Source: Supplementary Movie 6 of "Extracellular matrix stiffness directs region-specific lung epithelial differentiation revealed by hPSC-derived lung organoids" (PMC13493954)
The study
The authors grow airway organoids from human pluripotent stem cells (line H1, otherwise wild type) inside gelatin-based GelMA hydrogels of three stiffnesses (G30, about 3 kPa; G60, about 6 kPa; G90, about 11 kPa). They ask whether stiffness affects which epithelial cells form and how they function. Airway epithelium can include ciliated cells, whose beating can move fluid and particles.

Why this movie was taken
It is part of a mucociliary transport assay comparing the three stiffnesses; this is the G90 (stiffest) group. Fluorescent microspheres, 1 µm across, were added to the culture medium with the organoids. Bright spots on the dark background are bead signal; the organoid and its cilia are not labelled. Single panel, spinning-disk confocal, 20x objective, 20 frames per second, 400 frames, with a printed clock from 0 to 19.95 s. Scale bar 25 µm. In the analysis, beads were tracked individually, and beads without organoids served as the Brownian motion control.

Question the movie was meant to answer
How do the beads move over 20 s, in what directions and how fast, and is the motion directed or random?

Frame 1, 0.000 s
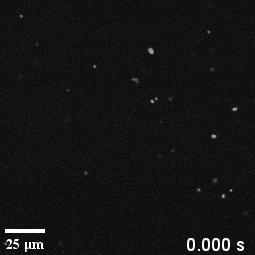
The system is an airway epithelium grown from human pluripotent stem cells in the stiffest gel (G90, about 11 kPa), tested here for whether it can drive fluid. In native airway, multiciliated cells carry many motile cilia on their apical surface. Dynein motors bend each cilium in an asymmetric stroke, typically around 10 times a second, and when neighbouring cells align their strokes they push fluid and mucus one way. Cells and cilia are unlabelled here, so the 1 µm beads have to report any flow.

At the start, about twenty bead signals are scattered through a field roughly 160 µm wide, with no lining up or pile-up that would trace an epithelial surface. Sharp and faint spots together suggest beads at different depths in the fluid. The larger or irregular spots are probably small clumps, which would diffuse more slowly than single beads.

One frame cannot show whether cilia are present or beating. In watery medium, thermal motion alone should carry a single bead only about 6–7 µm in 20 s, in a random direction. Long, persistent paths shared by neighbours would indicate flow, which would still have to be told apart from passive drift; independent jitter would mean that little ciliary force reaches this region.

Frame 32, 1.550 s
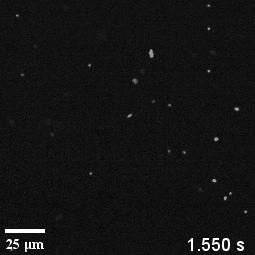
Fluid in the middle of the field is already being driven, and the unlabelled cilia probably show themselves through it. The bright central particle swings up and down on successive frames, up to about 1 µm either side of its path, and a blurred cluster above it swings by as much at about 10 Hz. Airway cilia beat in this range, whereas thermal motion has no preferred rhythm. At 20 frames a second, 10 Hz is the fastest rhythm the recording can follow, so the true rate may be somewhat higher.

While it swings, the particle travels about 17 µm down and to the left. More than half of that comes in the last 0.4 s, near 24 µm/s, far beyond diffusion. Its neighbour, about 3 µm away in projection, moves only some 2 µm, so the stream must be narrow or lie at another depth.

Most other beads shift 1–3 µm with mixed headings, close to the roughly 2 µm expected from diffusion. The large clump moves about 1.5 µm downward, toward the place where the runner started.

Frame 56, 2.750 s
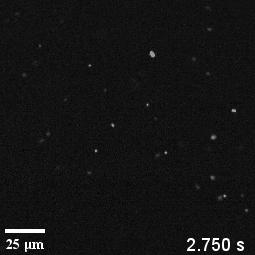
A narrow stream carries fluid leftward through the middle of the field. The bright particle stays on the same curved course for another 12 µm, at about 16 µm/s at first and then 6–7 µm/s as it levels out. Its former neighbour, left behind earlier, now moves about 4–5 µm in the same direction from nearly the same starting place. A second bead entering the route suggests that the fluid sets the path and weakens the idea of a single motile contaminant.

To the right, beads drift toward this stream: the lower-right group averages about 1 µm/s leftward, and a close pair there shifts together by about 3 µm, where diffusion predicts about 1.5 µm. A pump draws in surrounding fluid, so slow inflow beside a fast core fits localised ciliary forcing, though this short span cannot exclude convection. Left-hand beads barely move or go the other way.

One bead just above the stream's start and another lower right swing by about 0.6 µm at 8–9 Hz, so the fast rhythm is not confined to the runner. Several beads blur or sharpen almost in place as they change depth.

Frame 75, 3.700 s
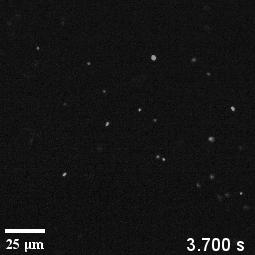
The central stream keeps its course while its first passenger slows. The first runner settles at the far end, still swinging by about 0.7 µm at close to 10 Hz. The bead that started beside it zigzags about 5–6 µm down and left along the first part of the same route. The fast zigzag and the net progress fit a bead carried over beating cilia, pushed forward and partly back in each cycle.

Lower-right beads still lean left, at about 0.65 µm/s on average, although single shifts of 1–2 µm overlap the 1.3–1.6 µm expected from diffusion. In the close pair below the stream, one bead moves about 3–4 µm left and the other about 1 µm, so speed changes sharply with position or depth.

Forcing is also visible at the far left. A bead there travels about 6 µm left in less than a second and fades, while another above it moves about 3 µm down toward the same area.

The clump moves by about 2.3 µm, mostly downward, and its outline rounds, probably as it tumbles end-on. A bright lower-left bead sharpens into focus as others fade.

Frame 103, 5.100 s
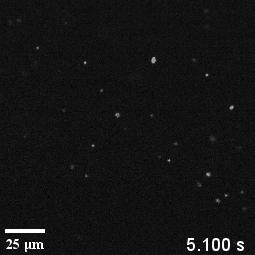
The stream carries its second bead. From the same start as the first runner, this bead descends leftward for about 14 µm, peaking near 25 µm/s between 3.95 and 4.65 s, then fades as it leaves the focal plane. Two beads taking one path about two seconds apart point to a standing flow, not to a particle swimming by itself.

The first runner has meanwhile turned back: it curls upward and right by about 8–9 µm, so fluid on the far side of the stream recirculates. A third bead, about 10 µm from the second, drifts some 3 µm left and up, toward the route. Models of patchy ciliated epithelium predict such swirls around clusters of beating cilia (PMC12779159).

Four beads around the centre and lower left swing by about 0.7–0.9 µm at 9–10 Hz, which neither convection nor settling would produce. A lower-left bead is carried about 6 µm on another heading, and a left-hand bead descends about 3.5 µm.

Outer beads mostly move 0.2–2.5 µm. The clump advances about 1.5 µm downward, again toward the stream.

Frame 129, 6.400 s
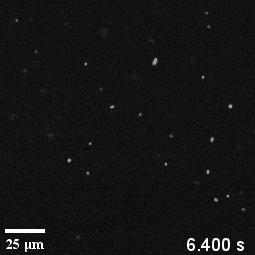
Fluid keeps feeding the central stream and circling beside it. The third bead, which lagged behind the earlier runner, now moves about 5–6 µm left and enters the same route. The bead that ran first climbs about 4 µm on the return side, its long axis swinging as it goes, so it is probably a tumbling bead pair. A lower-left bead also climbs about 4 µm, and another well below the clump moves some 3 µm up and left toward the head of the route. Diffusion predicts about 1.6 µm for each.

These headings differ by place, as expected if beads sit on different parts of one curved flow. Several beads carry a fast swing as well, up to about 0.9 µm at nearly 9 Hz left of centre, the range of an airway ciliary beat.

Among right-hand beads the leftward lean is weak, near 0.4 µm/s, and the lower-right pair moves only about 1 µm each in different directions. The clump moves just 1.2 µm. Gradual brightening of the lower-left bead and fading of the second runner show that beads also move in depth.

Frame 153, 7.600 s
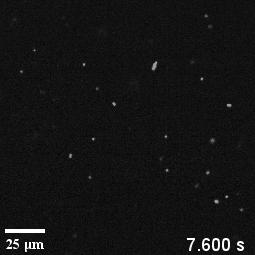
The central stream carries a third bead along its path. After entering more slowly, the bead runs about 11 µm down and left, peaking near 20 µm/s between 6.7 and 7.0 s, and dims as it leaves the focal plane. It follows almost the track taken by the two earlier runners, so the fluid here has a persistent direction even though beads pass through one at a time.

On the return side, the first runner moves about 6 µm up and right, against the stream, so it is still circling. Beads that move oppositely here are on different limbs of one swirl, not in unrelated motion. A bead below and right of the stream's head moves nearly 5 µm left, toward it.

Lower-right beads drift left at about 0.7 µm/s, and the clump advances about 2.7 µm downward while turning. Both movements lead toward the stream, consistent with fluid being drawn in, though convection could add to them. Several beads on the left and in the middle swing by about 0.4–0.6 µm at 9–10 Hz.

Most outer beads move 0.5–2.5 µm, close to the roughly 1.5 µm expected from diffusion.

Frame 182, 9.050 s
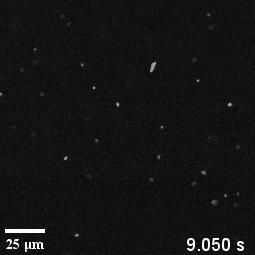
Fluid on the right is drawn leftward at its clearest so far, and fast swings show active forcing in the middle. Lower-right beads average about 1.1 µm/s leftward. The bead below the clump climbs about 6.5 µm up and left, toward the head of the stream that carried three beads earlier.

One bead in the lower centre moves only about 2 µm in 1.45 s but swings by about 1.2 µm either side at close to 10 Hz. Two more in the centre and left of centre swing by about 0.8–1.1 µm at 9–10 Hz. Little net travel with strong oscillation is expected where the to-and-fro part of the ciliary stroke exceeds the mean flow. The recording is near its sampling limit at this rate, so the true rate may be higher.

Just below that swinging bead, another descends obliquely by about 11 µm, mostly after 8.3 s, reaching 10–14 µm/s while fading. Flow therefore diverges over a few tens of micrometres.

Upper-right and left-hand beads mostly move 0.5–2.5 µm in mixed directions. Two beads brighten and vanish within about a second, suggesting vertical transit. The clump shifts only 1.2 µm.

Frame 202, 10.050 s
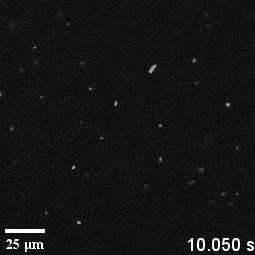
A small eddy becomes evident at lower left. The upper of two bright beads moves about 7 µm down and right in bursts of 20 µm/s or more, pausing between them. This closes a loop begun about six seconds earlier, when the same bead went right, up and then left around a path roughly 8–10 µm across. The bead below it climbs about 7–8 µm, mostly after 9.7 s. Opposing motion between neighbours is therefore expected here and does not argue against ciliary driving.

Two central beads swing by about 1.2 µm either side at close to 10 Hz while hardly changing position, so beating-like forcing continues in the middle. A lower-central bead carries on down and left by about 5–6 µm.

On the right, inflow persists at about 0.9 µm/s leftward. Single displacements, mostly 0.5–2 µm, overlap the 1.3 µm expected from diffusion, so the evidence lies in the shared direction.

Beads that fade or sharpen with little sideways movement suggest depth exchange. The clump turns gradually while shifting a little over 1 µm.

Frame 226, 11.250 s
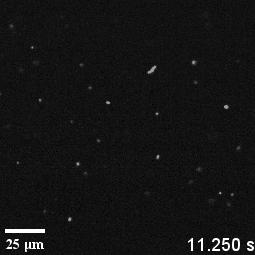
Directed motion strengthens around the central swirl. The bead below the clump climbs about 7.5 µm, holding roughly 7–9 µm/s after 10.45 s, and so nears the head of the stream from below. Two others move left almost continuously by about 5 and 6 µm in 1.2 s, where diffusion predicts about 1.5 µm: one is the first runner, still circling, and the other crosses toward the left side.

This persistence fits flow better than Brownian jitter. One bead less than 20 µm from the brighter left-mover shifts under 1 µm, so the flow still varies sharply with position or depth. Swings at 9–10 Hz, about 0.7–0.9 µm either side on two central beads, accompany the transport and favour cilia over convection.

Most right-hand beads drift left by 0.5–3 µm, near 0.9 µm/s on average. In the lower-left eddy the upper bright bead moves right, partly reverses and then rises, while the lower one pauses before jumping about 3.5 µm left.

The clump turns while moving under 1 µm, so little flow reaches it in this second.

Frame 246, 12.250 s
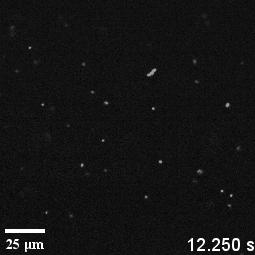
The slow inflow from the right pauses while beating-like forcing continues. Right-hand beads average almost no sideways movement in this second, within about 0.3 µm of zero, so the drift stalls but does not clearly reverse. Four beads in the middle and lower left nevertheless swing by about 0.7–1.0 µm at 9–10 Hz. Mean flow can therefore slacken briefly without the oscillation stopping, perhaps because beads change depth or because patches of cilia vary in how well they align their strokes.

Most beads move 1–3 µm, near or moderately above the 1.3 µm expected from diffusion, and none makes a fast run. The bead below the clump still climbs about 4–5 µm toward the head of the stream. On the left, one bead descends about 3 µm, another moves left and down by a similar amount, and left-hand beads as a group average about 0.7 µm downward.

A lower-central particle's long axis swings as it descends, probably a tumbling bead pair. The clump drifts about 1.7 µm downward. One lower-left bead fades as another appears near the centre, so beads still move between depths.

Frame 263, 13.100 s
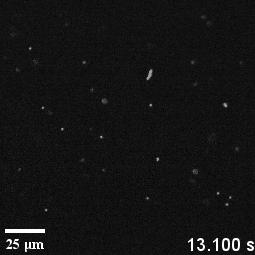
Inflow from the right resumes: right-hand beads nearly all move left, at about 1.2 µm/s on average. Individual shifts, mostly 1–3 µm, overlap the 1.2 µm expected from diffusion, but the shared heading does not. The bead below the clump creeps another 2–3 µm up and left, reaching the head of the central stream.

A second gathering region shows on the left. Two beads descend side by side by about 2–3 µm, and a third, sharpening into focus, moves about 4 µm left and down. All three head toward the same area, where a bead also ran left and faded in the first few seconds. Forcing there may come from another patch of cilia; a left-hand bead swings at about 8.8 Hz, slightly slower than most central ones.

Central and lower-left beads keep swinging by about 0.5–0.7 µm at 9–10 Hz, so forcing continues although no bead makes a long run. Other beads blur, so depth exchange continues.

The clump moves about 1.9 µm left and down and turns by roughly 25°, mostly late; weak shear may add to thermal tumbling.

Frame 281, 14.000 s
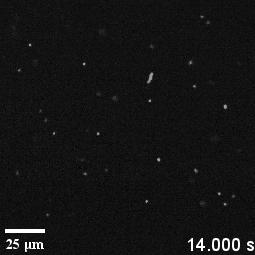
Fluid on the left converges while the right-hand inflow weakens. Three beads head for one place at the far left: two descend by about 2.5 and 5 µm, and one moves about 5–6 µm left and down, where diffusion predicts about 1.2–1.3 µm. Beads arriving from different sides need fluid to leave this focal plane, up or down, as a circulating flow would allow.

Between this region and the clump, two blurred beads move right by about 3 and 6–7 µm, one of them the first runner on the upper limb of its swirl, while a bead below them rises about 3 µm. Opposed headings here again fit recirculation. Blur makes the right-movers' speeds less certain.

On the right, drift averages only about 0.4 µm/s leftward and cannot be separated from zero over 0.9 s. Fast forcing has not weakened: central, lower-left and right-hand beads swing by about 0.8–1.0 µm at 9–10 Hz, and a left-hand bead by about 0.6 µm at 8.8 Hz.

One lower-left bead enters focus. The clump descends about 1.9 µm with little net turning.

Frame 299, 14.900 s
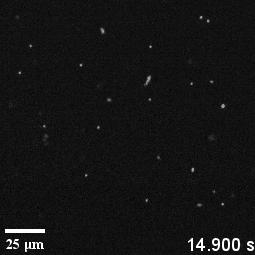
The ciliary rhythm is clear in the beads. One in the lower centre swings by almost 1 µm either side at about 9.4 Hz while staying in place, and two at lower right swing by about 0.7–0.8 µm at the same rate. In native airway, cilia beat in this range, so the regular swing is good indirect evidence of beating although no cilium is visible. Because swings are largest in the middle and small toward the edges, vibration of the whole field cannot explain them.

Fluid continues to gather at the far left. One bead descends about 4.5 µm and another moves left and slightly down by a similar distance, both toward the same spot. The blurred bead near the central swirl moves back left by about 3.7 µm, and one below it climbs about 3.7 µm; the bead nearest the clump waits almost still at the head of the stream.

Right-hand beads drift left at about 1 µm/s, with individual shifts of 0.4–2.4 µm, so inflow persists on average.

The clump shifts about 2 µm left and down, more than its size predicts. Several beads fade while others sharpen, so depth exchange continues.

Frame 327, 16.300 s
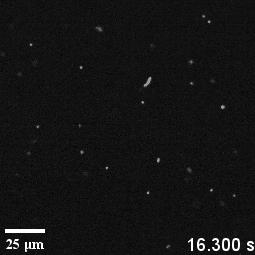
Fluid carries beads into both regions of forcing. Below the clump, the bead that waited at the head of the central stream begins to move left by almost 5 µm, steadily after 15.15 s. At the far left, one bead descends about 7 µm and joins others in the place where they have been gathering. Neither movement is Brownian: diffusion predicts about 1.6 µm.

A lower-central bead climbs roughly 6–7 µm between 15.35 and 16.05 s, then stalls. A blurred bead in the central swirl moves right by about 3 µm and drifts back over several tenths of a second, too slowly for a single beat. The beat-like swing is a separate movement: lower-right and lower-central beads keep it at about 0.6 µm and 9.4 Hz, and one at the far left swings by about 0.8 µm near 8 Hz.

Right-hand inflow averages about 0.6 µm/s in the lower part, with beads higher up showing almost none. The clump moves about 1.3 µm downward and, once sharp, looks like a bent rod, probably a chain of beads. Two central beads disappear near the end as others sharpen, so beads are changing depth.

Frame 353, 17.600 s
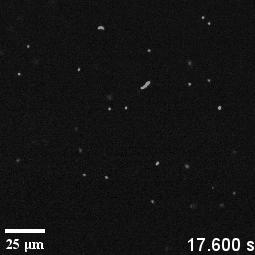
The central stream takes another bead. The one that climbed slowly to its head below the clump now speeds from about 5 to 20 µm/s or more between 17.15 and 17.6 s and travels about 11 µm left. It enters the route that three beads followed in the first seven seconds, so the flow has kept its place and direction for most of the recording. A bead about 10 µm from its endpoint barely moves, as expected at the edge of a narrow stream.

Elsewhere motion follows local curves. A lower-central bead jumps almost 5 µm downward, and one below it runs about 8 µm right and down, then drifts back over half-way. Toward the lower left, a bead holds about 8 µm/s leftward until 17.15 s.

Beads in the lower centre and left of centre swing by about 1.0–1.2 µm at close to 10 Hz, and a far-left bead by about 0.7 µm at 8.8 Hz. Forcing by cilia therefore remains the best explanation for the stream.

Right-hand beads drift left at about 0.6 µm/s, most shifting 0.5–2.5 µm. The clump drifts about 2.4 µm toward the stream and turns by roughly 20°.

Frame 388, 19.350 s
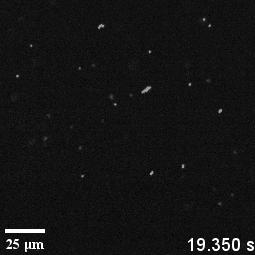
The fourth bead completes the central route. Below and left of the clump, it runs down and left for about 13 µm by 18.75 s, at roughly 8–16 µm/s, and fades as it leaves focus at the place where the first runner slowed early in the movie. The stream has therefore carried beads along one path at both ends of the recording. A bead about 10 µm away stays on the return side: it creeps up and slightly left, then moves about 4 µm right after 18.75 s, against the stream.

A bead just above that one swings by about 1.2 µm at close to 10 Hz. Lower-central and lower-right beads swing more gently at similar rates. A lower-central bead zigzags while descending 6–7 µm, and one at the left moves nearly 4 µm left.

Right-hand inflow is weak in this span, about 0.2 µm/s, and most beads there shift only 0.2–2.3 µm, around the 1.75 µm expected from diffusion. The clump moves almost 3 µm downward, continuing toward the stream. Cilia explain the rhythm and the curved path best; the bead-only control is still needed to separate ciliary inflow from convection at the edges.

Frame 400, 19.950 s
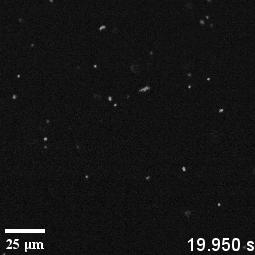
Forcing of the fluid continues to the end. Central beads still reverse step by step, moving about 1.1 µm per frame against 0.6 µm nearer the edges, and the reversal is stronger than random motion with measurement error would give. Most net shifts are 0.4–2 µm in 0.6 s, around the 1.0 µm expected from diffusion, so this last short span alone would hide the transport.

The lower-central bead moves farthest, about 4–5 µm: it first descends, then turns left and dims. A bent path fits curved flow. Upper and left-hand beads lean weakly right, while the clump moves about 1 µm left. Near 19.65 s some particles sharpen as others fade, so a slight focus change or vertical movement is possible.

Over 20 s the system shows a narrow central stream used by four beads in turn, swirls beside it, a gathering region at the far left, and slow inflow from the right and from above. With the 9–10 Hz swing, this indicates that the stiff-gel organoid's cilia beat and drive local transport. Flow is organised over tens of micrometres, not as one sheet across the field. Whether stiffness matters needs matched G30 and G60 recordings and the bead-only control.

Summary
In airway epithelium, multiciliated cells move fluid when dynein-driven cilia beat in alignment. Only the beads are visible here, and they report two kinds of forcing. First, beads in the middle of the field swing by up to about 1.2 µm either side at roughly 9–10 Hz, and the swing weakens with distance. Second, the fluid flows along lasting paths. A narrow curved stream below the clump carries four beads along nearly the same course (near 1–3, 4–4.7, 6–7 and 17–18.7 s), at up to about 25 µm/s. The first of these beads then circles back beside the stream, and another bead completes a loop at lower left.

Slower fluid feeds these regions. The clump descends about 24 µm toward the head of the stream. Six long-followed beads at the middle and lower right travel about 8–24 µm, all leftward, at an average near 0.5 µm/s that slackens at times but never clearly reverses. At the far left, at least three beads gather at one place. Upper-right and upper-left beads stay close to their starting points.

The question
The motion is both random and directed. Over about a second, most outer beads look Brownian. Over 20 s, diffusion alone predicts about 6–7 µm, so the clump and several right-hand beads are carried. In the centre, transport is fast and repeatable, but headings follow local curves, so there is no single current. Neither convection nor settling would give a 9–10 Hz swing, and four beads sharing one route is hard to explain by a swimming contaminant. Beating cilia are the best explanation, although none is seen in this movie. In a companion movie of G90 organoids, visible cilia beat at about 7.6 and 9.5 Hz, close to the bead rhythm. With 20 frames a second, a true rate slightly above 10 Hz would appear slightly below it.

Compared with one field each of the softer gels, oscillating beads were more common here (about 15% of 1.6-s track segments, against 4% in G30 and 3% in G60), and beads tracked for 5 s moved farther (median about 3.5 µm, against 2.6 and 1.9 µm). The G60 field also has a local stream with a swing near 9 Hz; the strongest swing in G30 is near 5.7 Hz. This fits stronger or wider forcing in G90, but bead clumping and unknown distance from the epithelium differ between fields. The bead-only control was not available.

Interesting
1. The flow is organised as a stream, swirls and slow inflow. Simulations of patchy ciliated epithelium also produce swirls around clusters of cilia (PMC12779159). I am confident of the pattern and fairly confident that cilia drive it. Imaging cilia and beads together, with and without the dynein inhibitor ciliobrevin D, would test this.

2. Beads gather at the far left and then fade, so fluid probably leaves the focal plane there. Beads in that region swing at about 8–9 Hz, often a little slower than central ones, which might mean a separate patch of cilia. Confidence is low to moderate. Volumetric bead tracking and faster imaging would show the vertical flow and the true frequencies.

3. Part of the slow right-hand drift could still be convection, and a small swing of about 0.2 µm shared by the whole field could be stage vibration or far-reaching ciliary flow. Beads fixed to the dish and bead-only wells would separate these.

